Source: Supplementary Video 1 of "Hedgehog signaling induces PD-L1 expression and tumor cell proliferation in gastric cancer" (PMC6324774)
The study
The authors grow organoids from normal mouse stomach (mFGO) or from gastric tumours of iLgr5;GLI2A mice, which express activated GLI2 in Lgr5 stem cells (mTGO). They embed them in Matrigel with bone marrow-derived dendritic cells (DCs) and CD8+ cytotoxic T lymphocytes (CTLs), and test PD-1/PD-L1 checkpoint blockade.

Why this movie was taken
It is a representative live view of one co-culture. The supplement labels Video 1 as mFGO/DC/CTL with PD-L1 inhibitor, but the main text cites it for mTGOs with pulsed DCs and CTLs, so organoid type and treatment are unsure. Brightfield on an inverted Zeiss LSM 710, no fluorescent markers; methods give one image every 15 min for up to 16 h. Single panel, no printed clock or scale bar. The first and last frames look like different fields, so the file may join several clips or conditions.

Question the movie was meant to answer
How do the organoid and any cells around it behave over time in this culture?

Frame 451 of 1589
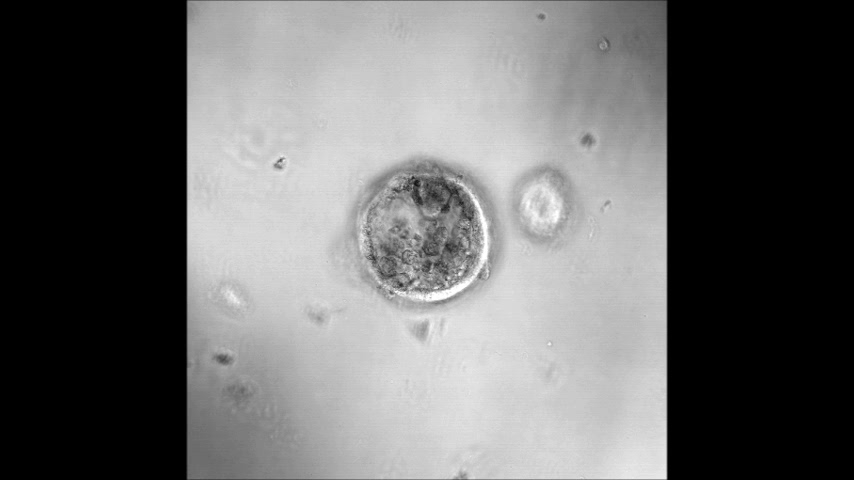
Gastric epithelial cells in Matrigel, renewed by stem and progenitor cells, build a closed sphere: a polarised sheet, basal side out against the matrix, apical side facing a lumen that collects secreted fluid, mucus and shed cells. In the full co-culture, dendritic cells present antigen and co-stimulate CD8+ T cells, which must then crawl through the gel, recognise peptide-MHC I on an epithelial cell and kill it with perforin and granzymes; PD-L1 on the epithelium can engage PD-1 and damp that attack. This culture leaves the immune partners out: the card before it reads "2. mGO + PD-L1 I", so it is the control for the inhibitor alone. The tissue is most likely normal stomach, because the companion movie of the same four conditions labels its organoids mTGO.

Here the organoid holds together as a sphere, its smooth, unbroken outline suggesting that the epithelium remains sealed. Rounded bodies and dark, granular material crowd its interior, probably shed or dying cells in the lumen, though some may be wall cells seen face-on. With no T cells listed, that load points to ordinary turnover or culture stress. One small body touches the rim and a few others lie scattered in the gel, probably debris or stray epithelial cells. A smaller neighbour, probably another organoid, lies out of focus.

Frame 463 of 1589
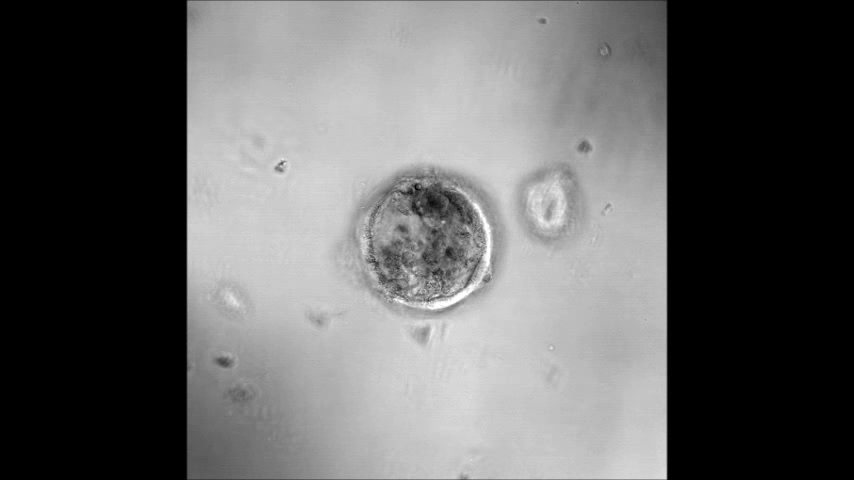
The organoid keeps its barrier and volume over this interval while the material inside it reorganises. Its diameter is almost unchanged and the rim is unbroken, so the epithelium is probably still holding its luminal fluid; a leak large enough to empty the lumen should make the sphere sag or shrink. Inside, the mass bulging from one side of the wall looks darker and more compact, and several rounded bodies have shifted or lost their sharp outlines. Shed cells could be clumping and breaking down in the lumen, although a change in focal depth would also blur them.

Nothing in the gel crawls. The small body at the rim stays attached without entering the wall, and the scattered bodies shift a little in the same direction as the organoid, as debris or dead cells would while the gel settles. That fits a culture with no immune cells listed. The neighbour's altered centre is too defocused to interpret.

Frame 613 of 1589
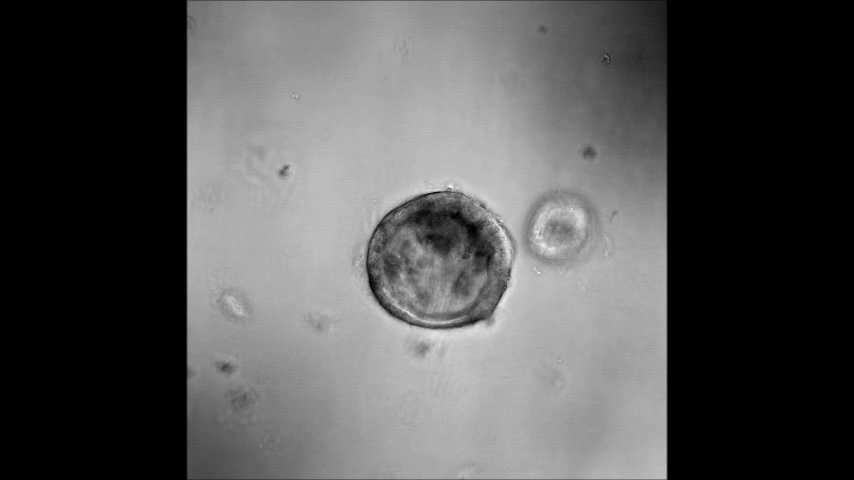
The epithelium stays closed and has not collapsed: the organoid is roughly a tenth wider than before, consistent with a sealed, fluid-filled lumen, although focusing nearer its equator would also widen it. The wall now reads as a distinct band, thicker on the side facing the neighbour and bulging slightly where the small body has stayed attached. That could be local crowding or rearrangement of epithelial cells, or an oblique view. The dark mass persists against the same side and now spreads along the wall, probably as shed material or piled-up cells, while the separate rounded bodies lose definition partly through defocus.

Both organoids move farther than the scattered bodies, so they are not simply drifting with the field: they are probably shifting or settling in soft gel, and the gap between them narrows. The neighbour changes repeatedly between oval and round. A few small bodies now show on the rim; with only the PD-L1 inhibitor added, they are probably blebs, extruded epithelial cells or debris, not T cells.

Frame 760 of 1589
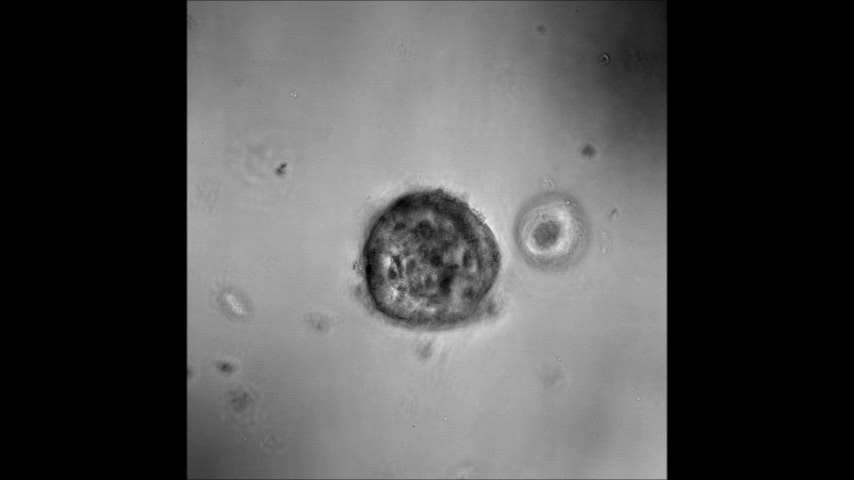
The epithelium is probably beginning to deteriorate: it still encloses a lumen, but its wall looks thicker and less orderly, and the interior fills with dark bodies. The clear luminal space shrinks step by step. First an elongated dark body sharpens within it, then more clumps and vacuole-like spaces appear until little open lumen is left. The organoid also narrows slightly across its width while its height holds, so the earlier widening was not sustained swelling. Modest fluid loss with cells shedding inward would fit, as cells packed around a smaller lumen form a thicker wall.

The outer surface turns from smooth to knobbly, and fuzzy material gathers along the lower flanks. Without immune cells in the recipe, this is most likely blebbing or extruded epithelium, or debris. The scattered bodies keep much the same focus, which argues against a general focus shift, though the organoid itself could have sunk or rotated. Crowding and a rough surface can therefore arise without T cells, from culture stress, ordinary turnover or possibly the inhibitor itself.

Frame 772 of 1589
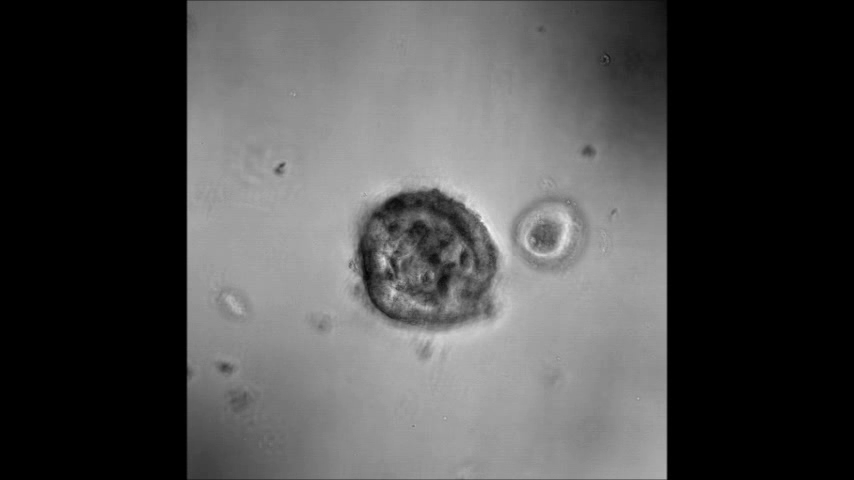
The epithelium is losing its rounded shape, probably because luminal pressure no longer stretches the wall evenly. The side facing the neighbour straightens, and a blunt corner pushes out below it where fuzzy material had gathered, with a shallow dent between. Overall size hardly changes, so this looks like local buckling or uneven contraction of the sheet rather than collapse. The wall on that side also stands out as a thick, dark-edged band, and the opposite rim shifts slightly away from the neighbour.

The larger bodies inside keep roughly the same arrangement, which argues against a large rotation, though a slight tilt could still sharpen the band. The corner now looks continuous with the organoid: it may be epithelial cells bulging or being extruded, or debris brought into focus. The scattered bodies barely move, as expected with no immune cells added, so this worsening shape belongs to the epithelium and its medium, not to T-cell killing. The neighbour only changes outline again, as before.

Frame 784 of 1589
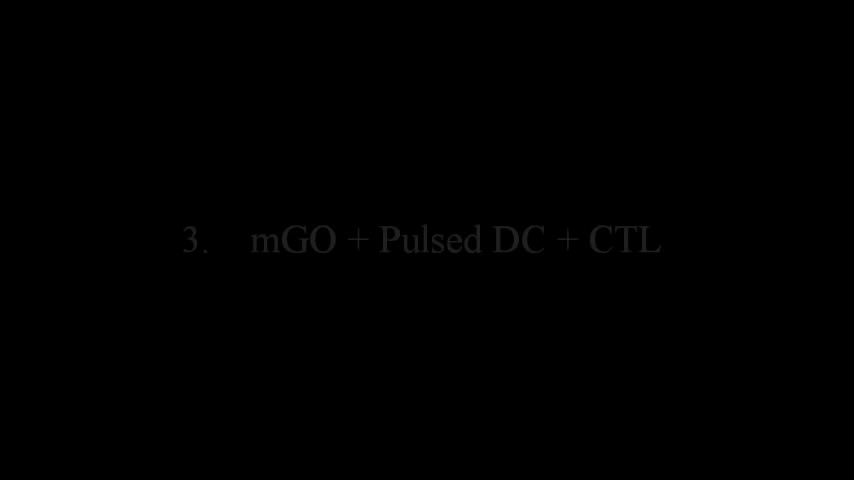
The organoid's deterioration ends here as a record, not as a biological outcome: it still holds its blunt corner and crowded lumen without rupture or collapse when the clip stops. This was condition 2, organoid with PD-L1 inhibitor and no immune cells, so its filled lumen and knobbly outline are a baseline for culture stress or a direct effect of the drug. A card then announces condition 3, mGO + Pulsed DC + CTL, so the next organoids should come from a separate culture.

In condition 3, dendritic cells loaded with antigen, probably organoid-derived, should present peptides to CTLs and help activate them to recognise matching epithelial cells. In a later human version of this assay, dendritic cells were pulsed with organoid-conditioned medium and then cultured with the CTLs for 24 h before the organoids were added (PMC8699100). The card names no inhibitor, so PD-L1, if the epithelium expresses it, could still restrain PD-1-bearing CTLs. "mGO" probably means normal tissue, since the companion movie uses mTGO for tumour organoids.

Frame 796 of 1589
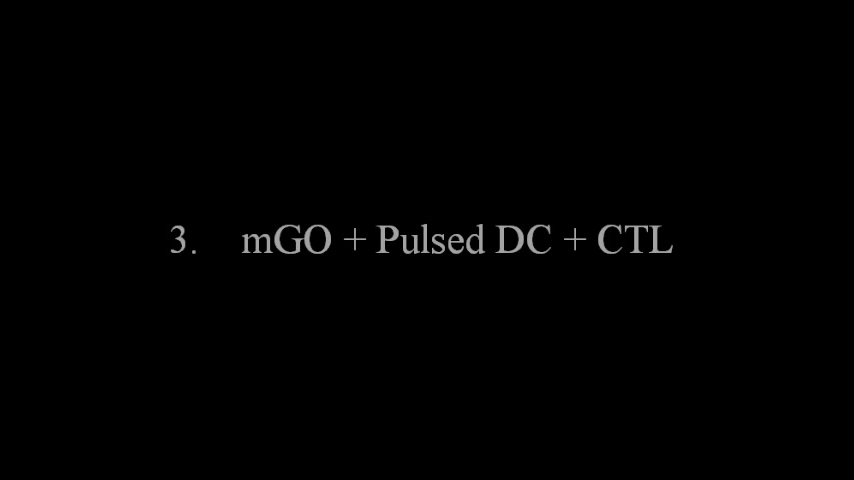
No cells are visible in this interval; only the card for condition 3 brightens, with no new term added, so it tells us nothing further about organoid health or T-cell activity. It does confirm the design: organoid, antigen-pulsed dendritic cells and CTLs share the gel, with no inhibitor named.

That sets what the coming clip can test. If the dendritic cells have primed the CTLs well, some small cells should crawl on independent paths, reach the basal surface of the epithelium and linger there before nearby epithelial cells bleb or the wall gives way. If PD-L1 on the epithelium restrains them, contacts could form without much damage. The previous organoid lost its smooth outline and open lumen with no T cells added at all, so crowding or buckling alone would be weak evidence of killing here; contact followed by local damage would be stronger.

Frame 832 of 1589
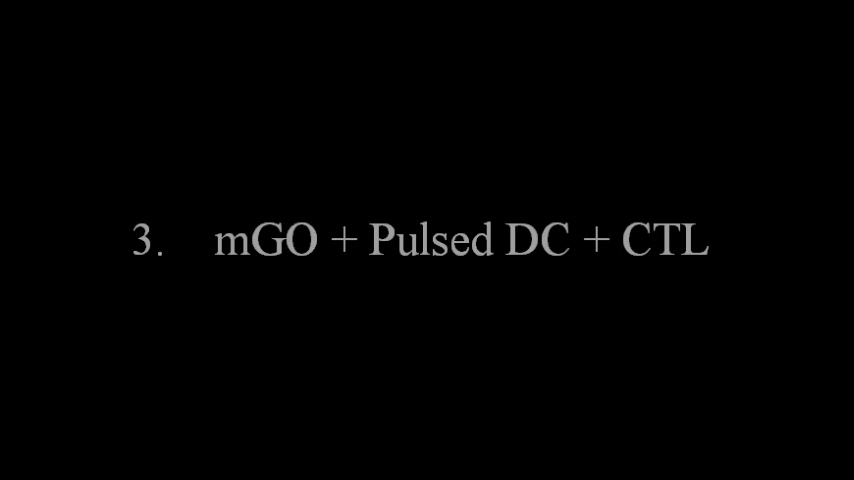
The culture is still out of view: the condition 3 card completes its display and fades with its wording unchanged, so this interval says nothing about the epithelium or the immune cells, and no biological time can be read from it.

One point matters for reading the clip that should follow. In other work, naive CD8+ T cells need a day or more of antigen and co-stimulation to become killers. Primed CTLs can kill tumour cells and cell lines within minutes to hours, but killing of normal primary keratinocytes is much slower, with one target dying about 21 h into a co-culture (PMC4011687). With recordings of up to 16 hours, any early killing would depend on CTLs activated before imaging, and normal epithelium could outlast the recording even if it is recognised. The card lists what was added, but does not confirm that live dendritic cells or CTLs lie near the imaged organoid. Without markers, only shape and movement can hint at which cells are which.

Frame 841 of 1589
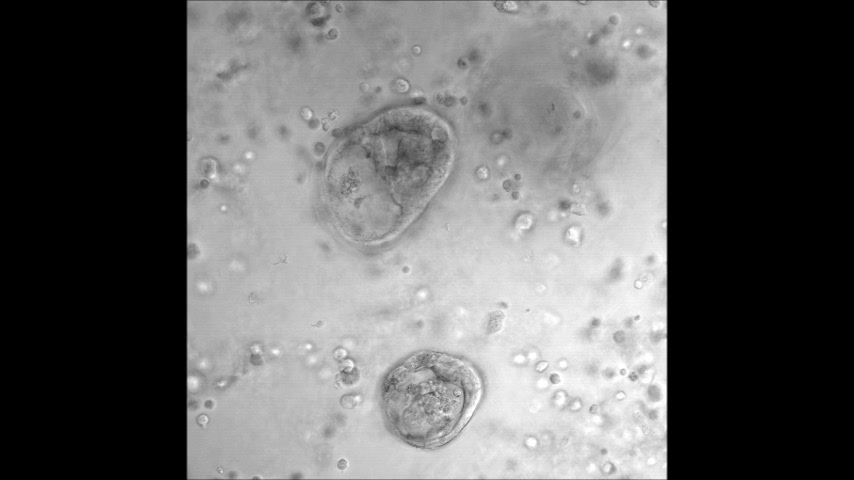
Condition 3 opens with gastric epithelia that still enclose their contents, now in a gel crowded with small cells. The larger organoid has a continuous outer rim; a dark, folded mass fills one side of it, perhaps infolded epithelium or piled-up shed cells, beside a clearer space with granular debris. The smaller one has an uneven wall around a packed, granular core. Both carry this material from the first view, so it cannot count as killing seen in this clip, although co-culture may have begun earlier.

Far more small bodies lie around these organoids than in the previous clip, which had no immune cells added and a nearly empty gel, so most of them probably came with the dendritic cell and CTL preparations. The small round ones could be CTLs and the larger, irregular ones dendritic cells, but dead cells are possible too. Several gather along the upper flank of the larger organoid, some apparently touching it. One image cannot show whether they arrived by crawling or were simply embedded there.

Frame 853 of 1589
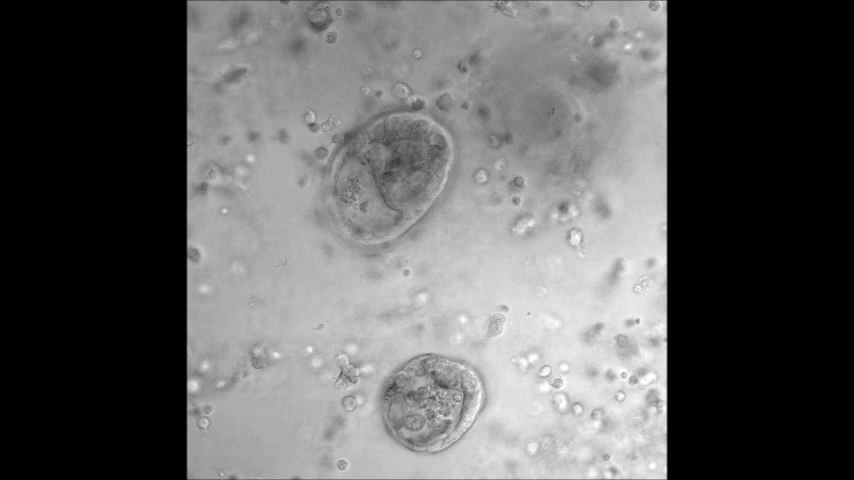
Some of the small cells around the organoids are alive and reshaping, which strengthens the case that immune cells share this gel. Between the two organoids, one of the larger bodies stays almost in place but puts out a thin tail on one side. Beside the smaller organoid, a group of rounded cells becomes a ragged cluster, and a body near the upper flank of the larger organoid now looks angular. Actin-driven probing by dendritic cells would fit the larger, branching shapes, although a T cell can also trail a tail and a dying cell can deform. Many other bodies hardly move, so activity is uneven.

Both epithelia remain closed. The larger organoid narrows slightly, perhaps from minor fluid loss or tilt. In the smaller one, a round body becomes distinct in the lumen beside the granular core, probably a shed cell or a cyst-like cluster coming into focus. No cell visibly enters either wall, so immune activity is not yet matched by killing.

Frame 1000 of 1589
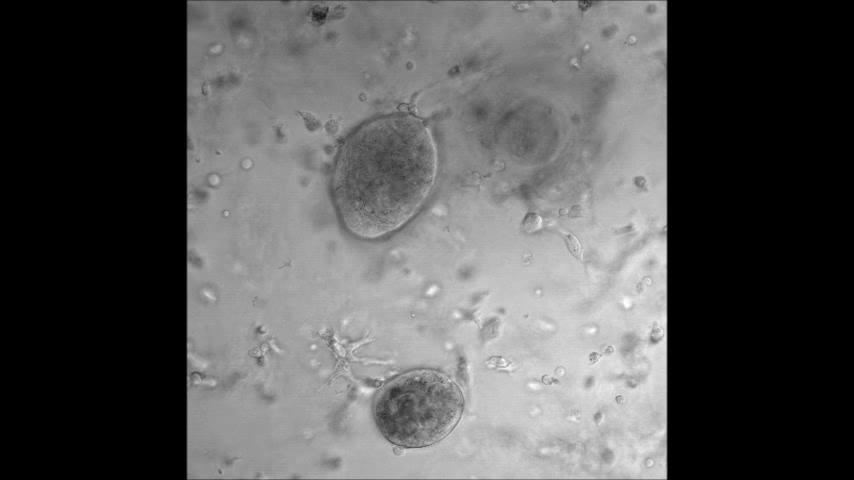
Both epithelia now compact. The larger one's fold sweeps across its clear space within two images (853 to 871), leaving it evenly granular, and its outline area falls by roughly a fifth from the clip's first view; a smaller outline makes real loss of luminal fluid likelier than focus alone. The smaller one loses its clear spaces, darkens and shrinks by about a quarter, mostly by frame 922, then little more. Both outlines stay unbroken. The organoid kept earlier with inhibitor but no immune cells did not shrink, whereas the one with unpulsed dendritic cells and CTLs did, so compaction may need the immune cells or their products but not pulsed antigen.

The gel's cells become strongly active. The ragged cluster beside the smaller organoid grows into a star of long, branching arms, some reaching its flank; such actin-driven arms fit dendritic cells. On the opposite shoulder a strand meets the wall near frame 922 and later loses that link, leaving a body against the rim. These long contacts come mostly after the shrinkage, though cells settle on the larger organoid's upper pole as its lumen closes. Late on, a small round body appears on the smaller organoid's lower wall, perhaps a bleb, an extruded cell or a T cell; no entry or wall failure follows.

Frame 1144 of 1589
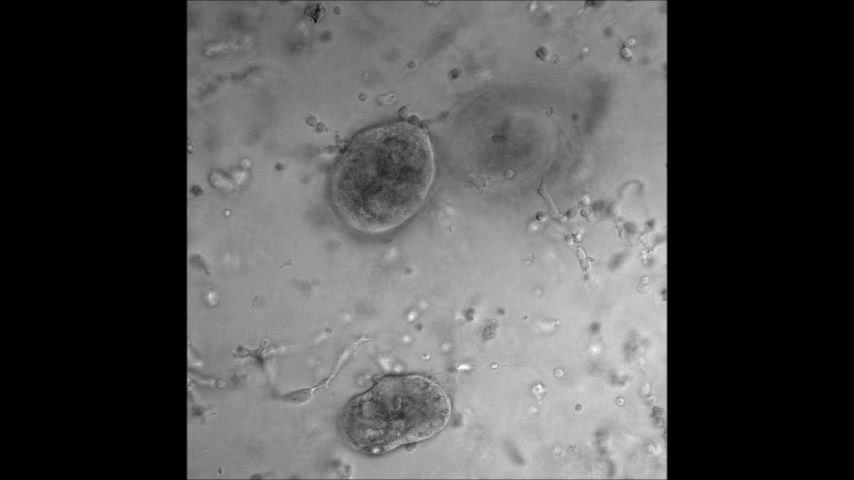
The immune-like cells keep remodelling their contacts while the smaller epithelium loses its round shape. On the shoulder away from the star, elongated cells rebuild a strand at the rim, shorten it, extend it again into a long chain near frame 1072, then break up into a short remnant and separate bodies. The star rearranges too, ending with a long, bipolar cell stretched through the gel: migratory dendritic cells fit, but stromal cells could do this.

The smaller organoid is slightly oval before the chain is longest, then keeps elongating after it breaks, mostly away from it, so pulling by the chain is unlikely to be the main cause. Its earlier shrinkage reverses in outline: it spreads and pale spaces reopen inside, as a re-expanding lumen or a turning, flattening body would show. A dent forms on the star-facing side, where small bodies lie close to the wall, and the small round body stays fixed to the lower wall throughout, which fits an attached cell or bleb better than a passing one. Local contact, uneven epithelial contraction or rotation could explain the shape. The larger organoid becomes shorter, rounder and patchier, perhaps through further compaction, while cells remain at its upper pole. Neither wall visibly ruptures, so T-cell killing is still unproven.

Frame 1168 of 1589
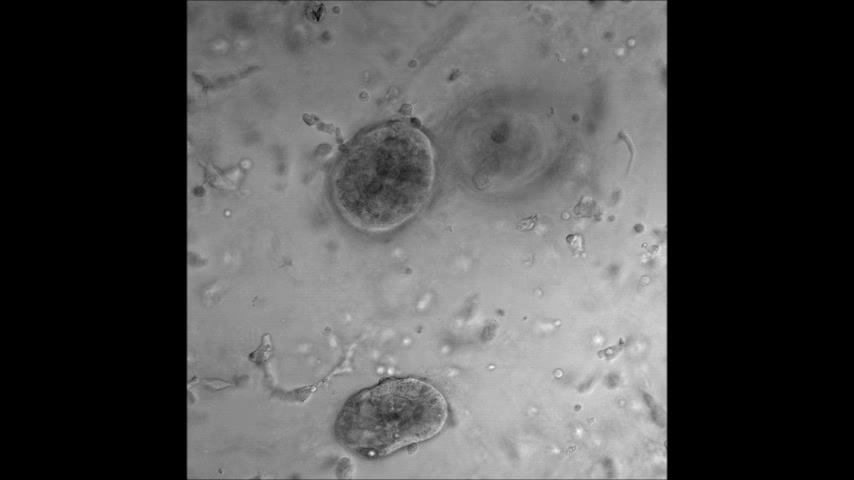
The immune-like cells are still swapping contacts rather than massing for a sustained attack. Beside the large, defocused organoid, a branched network of round and elongated cells breaks first into short pieces, then into compact, angular bodies. That speed fits motile cells retracting their processes, though some may have rounded up to die or left focus. Near the smaller epithelium, the bipolar cell forks at its organoid-facing end, then thickens and seems to join the remodelled star in a bent chain, as dendritic or stromal cells could.

The smaller organoid's dent becomes shallower and its pale internal spaces less distinct, leaving a smoother, bean-like outline. Lasting wall damage would not be expected to smooth out so quickly, so I now favour contraction or a slight turn over my earlier suggestion of local damage. The larger in-focus organoid becomes slightly rounder while cells flatten at its upper pole and then round again; on its shoulder a bead-like string of cells reaches the rim. Neither in-focus wall visibly breaks, so these contacts look like probing, without evident killing.

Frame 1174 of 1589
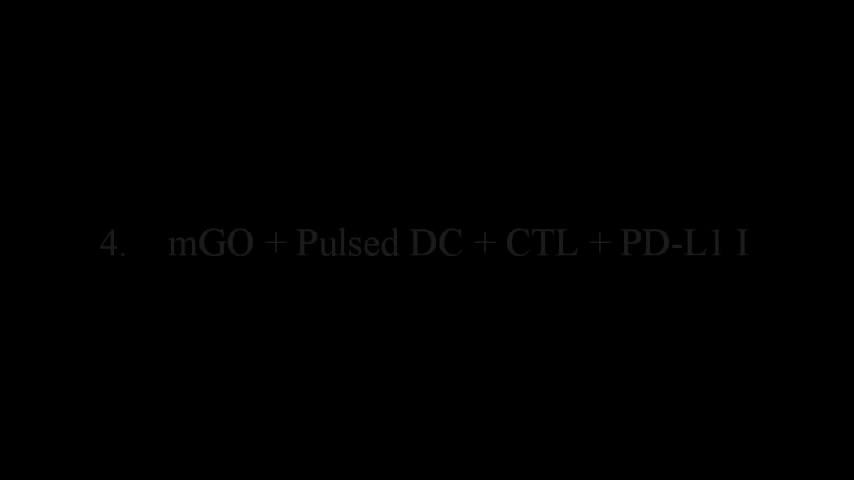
The condition 3 epithelia leave view with their in-focus walls unbroken, so that record ends without visible killing, though it says nothing about their later fate. The new card adds a PD-L1 inhibitor to organoid, pulsed dendritic cells and CTLs. The file now has its full set: unpulsed dendritic cells with CTLs, inhibitor alone, pulsed dendritic cells with CTLs, and that mixture with inhibitor. The next organoid should again be a separate culture.

In other work, PD-1 engaged by PD-L1 recruits the phosphatase SHP-2, which weakens T-cell receptor and CD28 signalling. Dendritic cells can carry PD-L1 as well as epithelium, so blocking it could strengthen both CTL activation and killing. It cannot supply antigen recognition or bring CTLs to the wall.

If PD-L1 was the main restraint, CTL contacts should now be followed by local blebbing, shedding or wall failure. Compaction or reshaping alone would be weak evidence: the organoid with unpulsed dendritic cells compacted too, and the one with inhibitor alone grew crowded and knobbly.

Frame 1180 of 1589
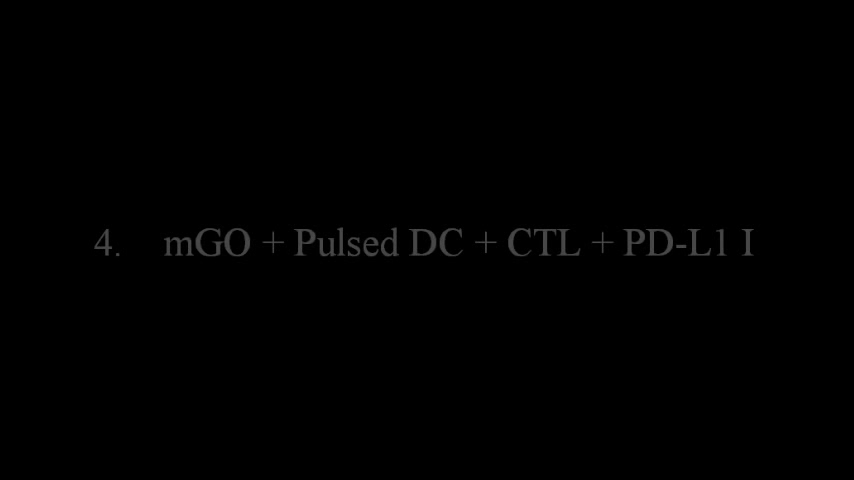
No cells are in view; the condition 4 card only brightens with its wording unchanged, so the interval shows nothing about the epithelium, the immune cells or the inhibitor's effect.

The card describes the same mixture as condition 3 plus the PD-L1 inhibitor, which makes condition 3 the closest comparison, with condition 2 showing the inhibitor without immune cells. Condition 3's organoids changed shape and their lumens became less distinct, yet their in-focus walls held while branching cells probed nearby. If the PD-1/PD-L1 pair was restraining CTLs already primed against these organoids, its release could act within the recording, because primed killers need no new round of priming. If too few CTLs were primed or close to the wall, or if normal epithelium offers them little PD-L1 or little to recognise, the inhibitor might change little. Each clip shows only a few organoids, so a difference between them would suggest an effect of the inhibitor without proving it.

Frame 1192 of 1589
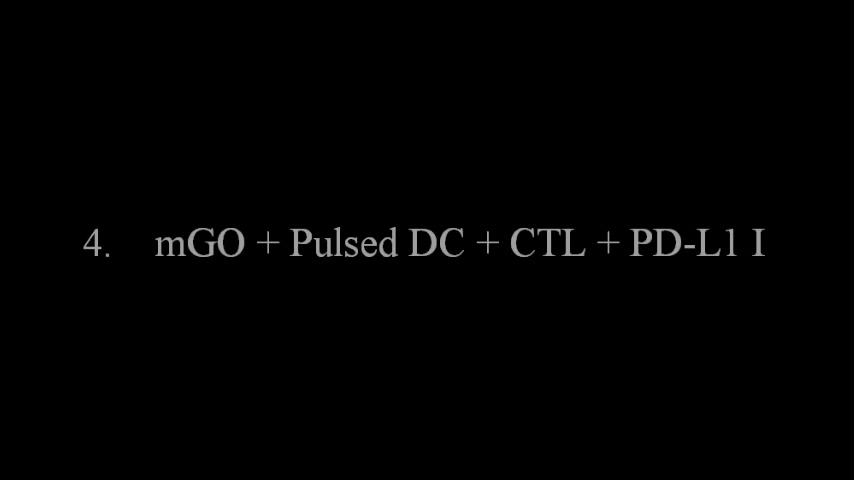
The cultures remain out of view: the condition 4 card only brightens, with the same wording, so this interval says nothing about the epithelium, the immune cells or the inhibitor's effect.

The card does not say when the inhibitor was added or whether it is an antibody or a small molecule, which affects how its timing can be read. An antibody would have to diffuse through the gel to reach PD-L1 on dendritic cells or on the basolateral side of the epithelium, while existing CTL contacts might respond soon after it arrives. In other work, PD-L1 also binds CD80 on the same dendritic cell, and some blocking antibodies free that CD80 to co-stimulate T cells through CD28. More damage in the next clip could therefore come from better-stimulated CTLs as well as from less restraint at the epithelial wall, and brightfield images alone could not separate the two.

